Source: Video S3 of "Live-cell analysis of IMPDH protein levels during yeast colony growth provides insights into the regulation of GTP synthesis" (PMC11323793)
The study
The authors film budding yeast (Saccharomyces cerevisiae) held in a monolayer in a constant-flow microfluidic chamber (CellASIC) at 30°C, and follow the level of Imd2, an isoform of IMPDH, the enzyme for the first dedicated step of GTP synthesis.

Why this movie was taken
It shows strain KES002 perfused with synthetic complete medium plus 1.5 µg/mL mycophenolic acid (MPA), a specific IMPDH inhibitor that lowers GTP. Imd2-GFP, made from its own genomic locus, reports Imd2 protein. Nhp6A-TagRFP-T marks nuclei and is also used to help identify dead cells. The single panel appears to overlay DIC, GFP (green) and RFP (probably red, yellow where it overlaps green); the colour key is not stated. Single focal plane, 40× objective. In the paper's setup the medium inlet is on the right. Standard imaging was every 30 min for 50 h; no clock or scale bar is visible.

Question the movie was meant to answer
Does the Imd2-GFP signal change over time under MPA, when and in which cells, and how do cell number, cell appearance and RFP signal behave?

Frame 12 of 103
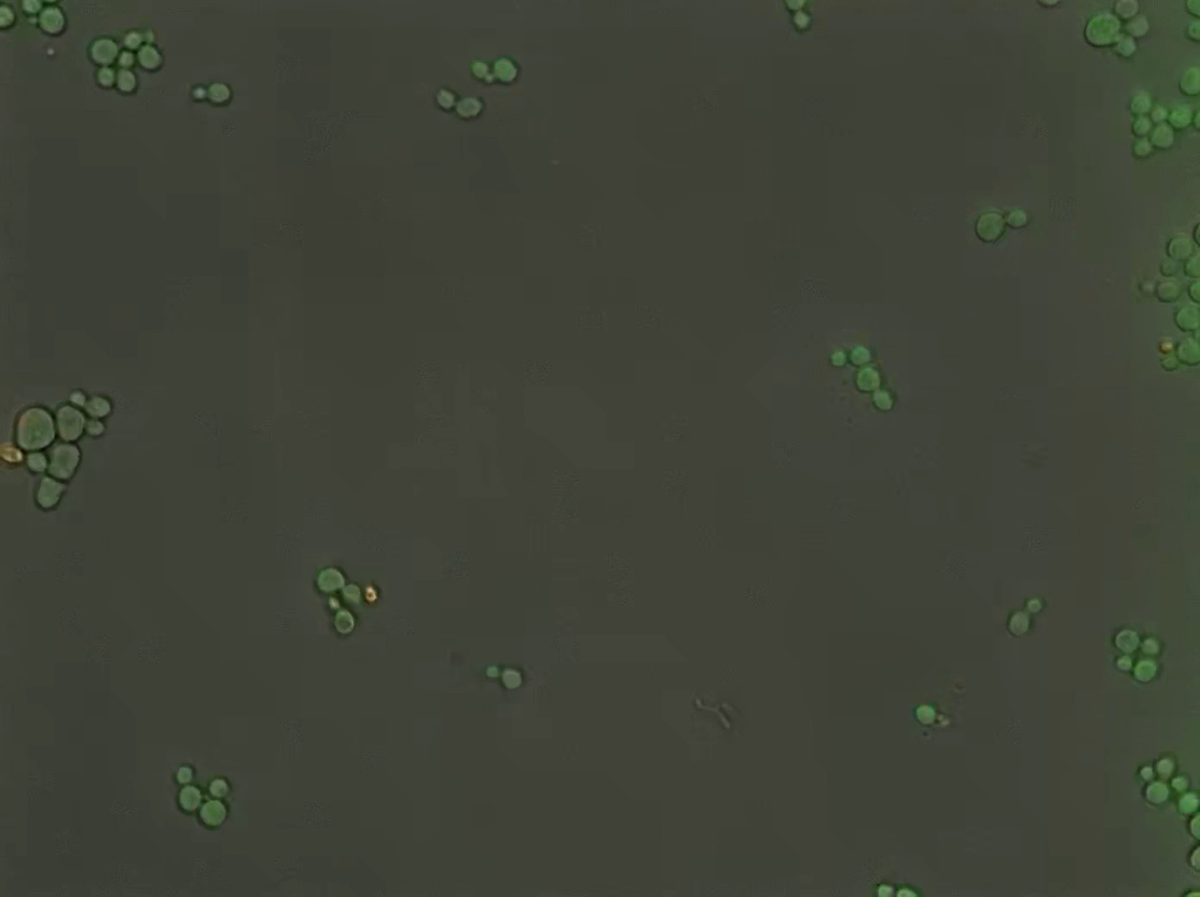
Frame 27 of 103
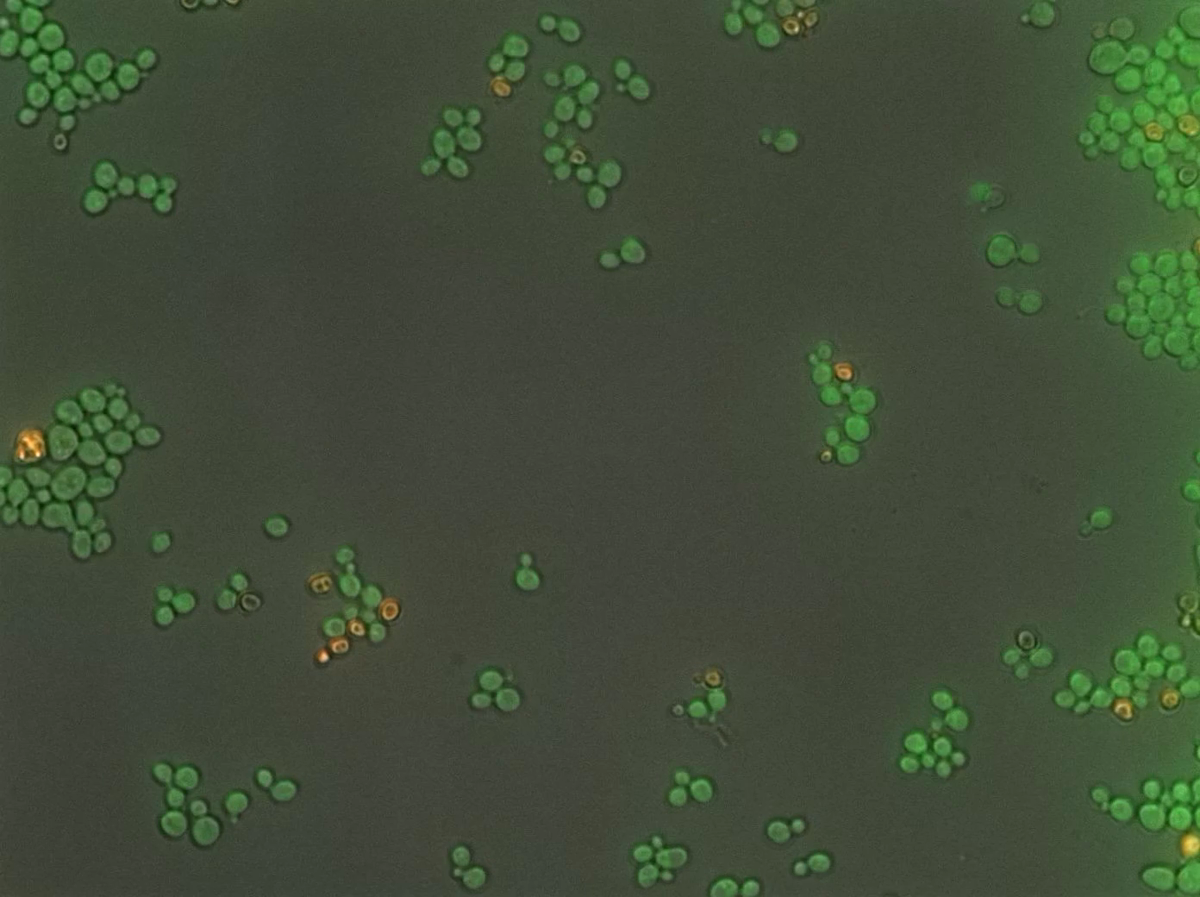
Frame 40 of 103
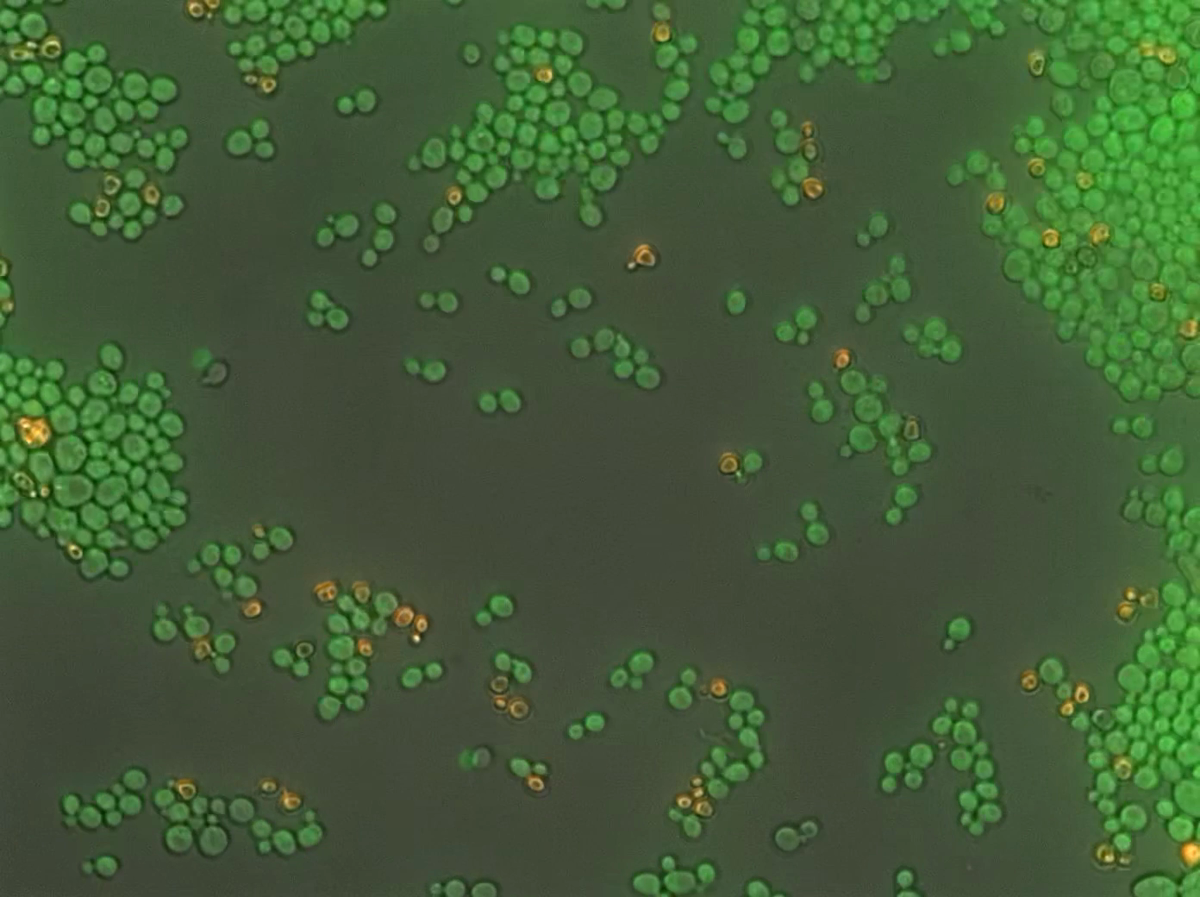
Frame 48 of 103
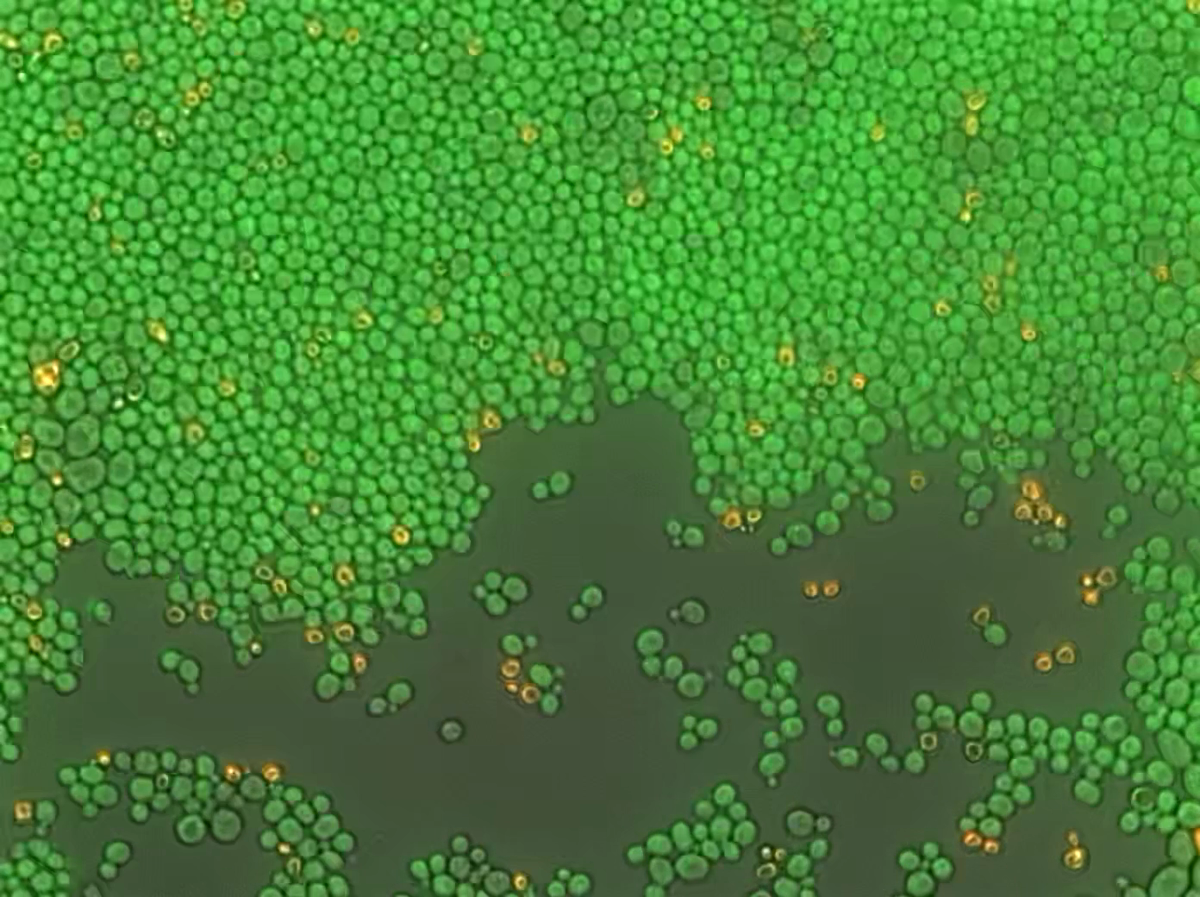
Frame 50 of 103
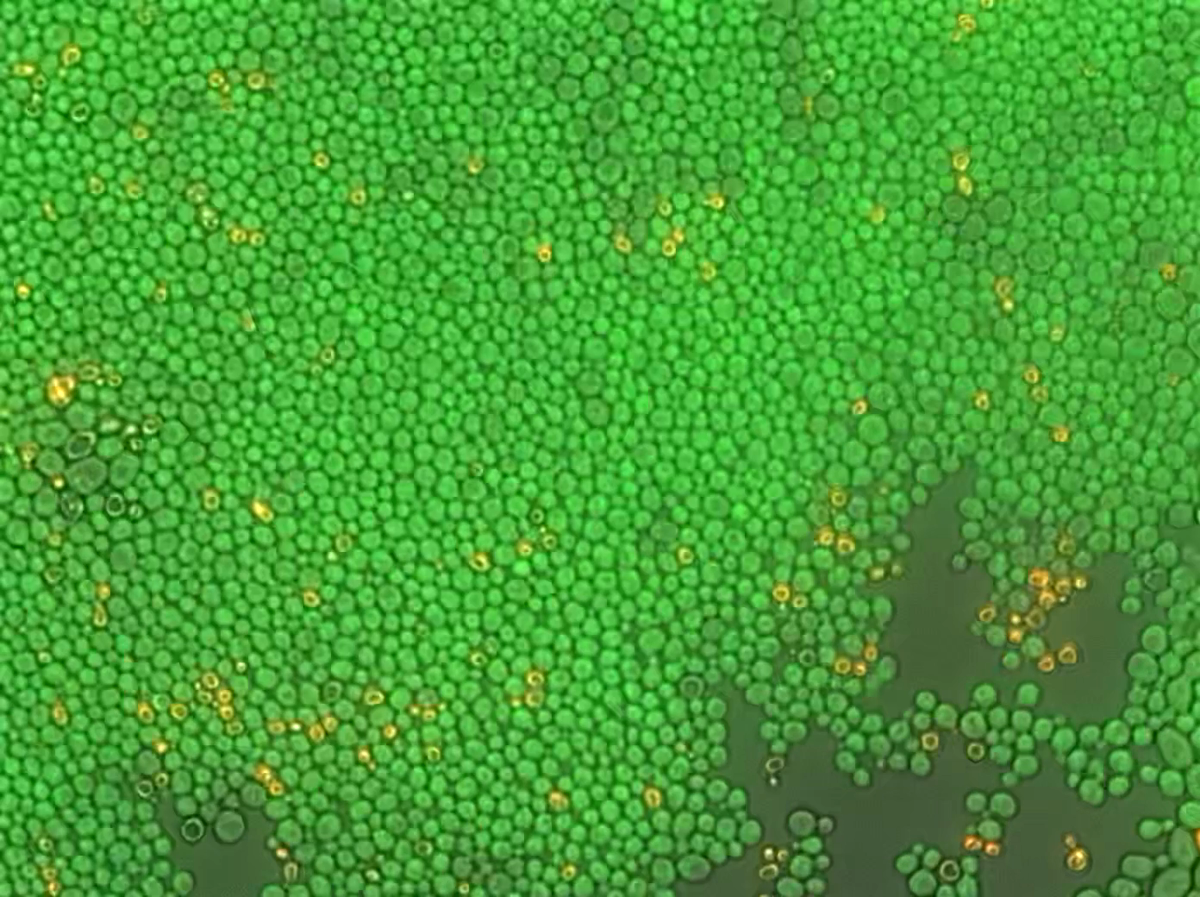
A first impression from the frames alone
Dying cells lose Imd2-GFP and hollow out before whole-cell RFP signal appears. Seen: an Imd2-positive cell in the downstream group at frame 12 is a dark, shrunken body at frame 15 and RFP-bright by frame 18. Around frames 38-41 another cell in the same group is a pale ring and then RFP-bright one frame later. The same order recurs in other groups. RFP fills the body instead of marking a compact nucleus. Established: cytosolic proteins can leak or be degraded once membranes or vacuoles rupture. Inference: there may be an early lytic stage without strong RFP, so scoring death by RFP alone would be late by roughly 0.5-2 h. The late RFP signal may be autofluorescence or released marker.

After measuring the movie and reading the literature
Dying yeast collapse before red builds up
In 27 of 27 yeast deaths followed under a GTP-lowering drug, the cell had collapsed, usually with a drop in its green protein, while the red glow used to call it dead was still below half of its later level; where that red comes from is untested.

First, what could not be tested. The files hold no strain without TagRFP-T, no raw channels, no permeability dye during a death and no vacuole marker. The cause of the collapse and the source of the red are therefore inferred.

What is seen is a consistent sequence in yeast dying under mycophenolic acid. A full green cell becomes, within one half-hour frame, a small high-contrast ring, and the orange signal used to recognise dead cells then builds up over hours. The first reader's cell shows it (frames 11 to 18). I aligned 19 deaths in this movie and 8 in the second drug movie, S6. Red at the first hollow frame was below half of its level up to 3 h later in 19 of 19 and 8 of 8, with a median half-time of about one hour in S3. Green fell by at least a fifth in 17 of 19 and 6 of 8. Among hollow cells found without using the red signal, all 9 that could be followed turned red.

Several measurements limit the claim. Red is already above noise in the first hollow frame in 18 of 19 deaths here and 3 of 8 in S6, so "before red appears" is not strictly true; "before red becomes strong" is. Two deaths here show almost no green fall. In untreated S7, hollow shape precedes red, but neither of two measured cells lost much green, and the one traced death in untreated S1 brightened in green. The green loss is thus shown only under the drug. "Lytic" is unproven. A bright-red threshold would date these deaths roughly an hour late.

On the source of the red, green in the corpse rises again with red in all 27 traced drug deaths, and one S7 corpse ends far greener than living cells, which a red nuclear marker alone should not cause. Against this, the green rise is weak in S6, only 61% of its red objects are greener than their neighbours, and display gain explains the order but not the size of differences between movies. I hold autofluorescence as the larger part at about even odds.

The paper reports the endpoint, small RFP-bright cells usually GFP-dark with the drug (Fig S4). Figs 2-5 add no timing of single deaths. The nearest paper I opened, PMC8689514, already shows abrupt shrinkage with dye entry at yeast death. What is left is the timing of green fall and slow red in this strain under the drug: real, modest and useful mainly as a caution about a death marker.

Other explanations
1) Released or slowly maturing Nhp6A-TagRFP-T is the main red source. For: the strain carries it and the paper assigns the signal to it. Against: green rises too (27/27), weakly in S6. About 40%.
2) GFP quenched by acid after vacuole rupture, recovering later, instead of lost. For: green falls then partly returns. Against: in S7 green overshoots the living level. About 25% as a contributor; not separable here.
3) Focus change. Against: lasting single-cell shrinkage next to unchanged neighbours; 9/9 RFP-blind hollow cells turned red. Under 3%.
4) Green fall is partly shrinkage out of a fixed disc. For: T was chosen by shape and cells shrink. Against: hollow centres are visibly colourless. Contributes to the size of the fall.
5) Drug-specific. Hollow-then-red occurs without MPA (2 followed S7 cells), but the green fall was not measured there, so drug dependence of that part is open; low living Imd2-GFP without MPA could hide it.
6) Photo-oxidation from repeated exposure: untested.

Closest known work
Nearest opened: PMC8689514 (passages), yeast shrink about 27% in area at death together with propidium iodide entry, hourly imaging. Same: abrupt shrinkage at death. Left as new: under MPA the GFP fall at collapse and the roughly 1 h half-time of the strain's own red signal.
PMC11323793 (source, opened): endpoint GFP-dark, RFP-bright association; new here is only the order and timing.
Abstract only: PMC6100089 (GFP falls with viability in human cells), PMC5007472 (propidium iodide death timing in bacteria), PMC4931842 (worm autofluorescence). PMC5940150 (passages opened): not relevant.
No paper with this order in yeast was found; the searches cover titles and abstracts.

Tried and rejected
DAPI movie S4 as a test for permeable but RFP-dim cells: no RFP channel. Basal green as gain calibration: order agrees, size does not. S1 automated tracking: most back-tracks fail after confluence. RFP-blind hollow detector: poorly specific (138, 119 and 448 candidates, mostly live cells or buds); only the 28 shown per movie were judged by eye. Live cells with red patches in S6 and mistracked rows were discarded by eye. Dropped from my first version: that death in general begins with GFP loss, and that corpse autofluorescence explains the paper's contrast between drug and no drug.

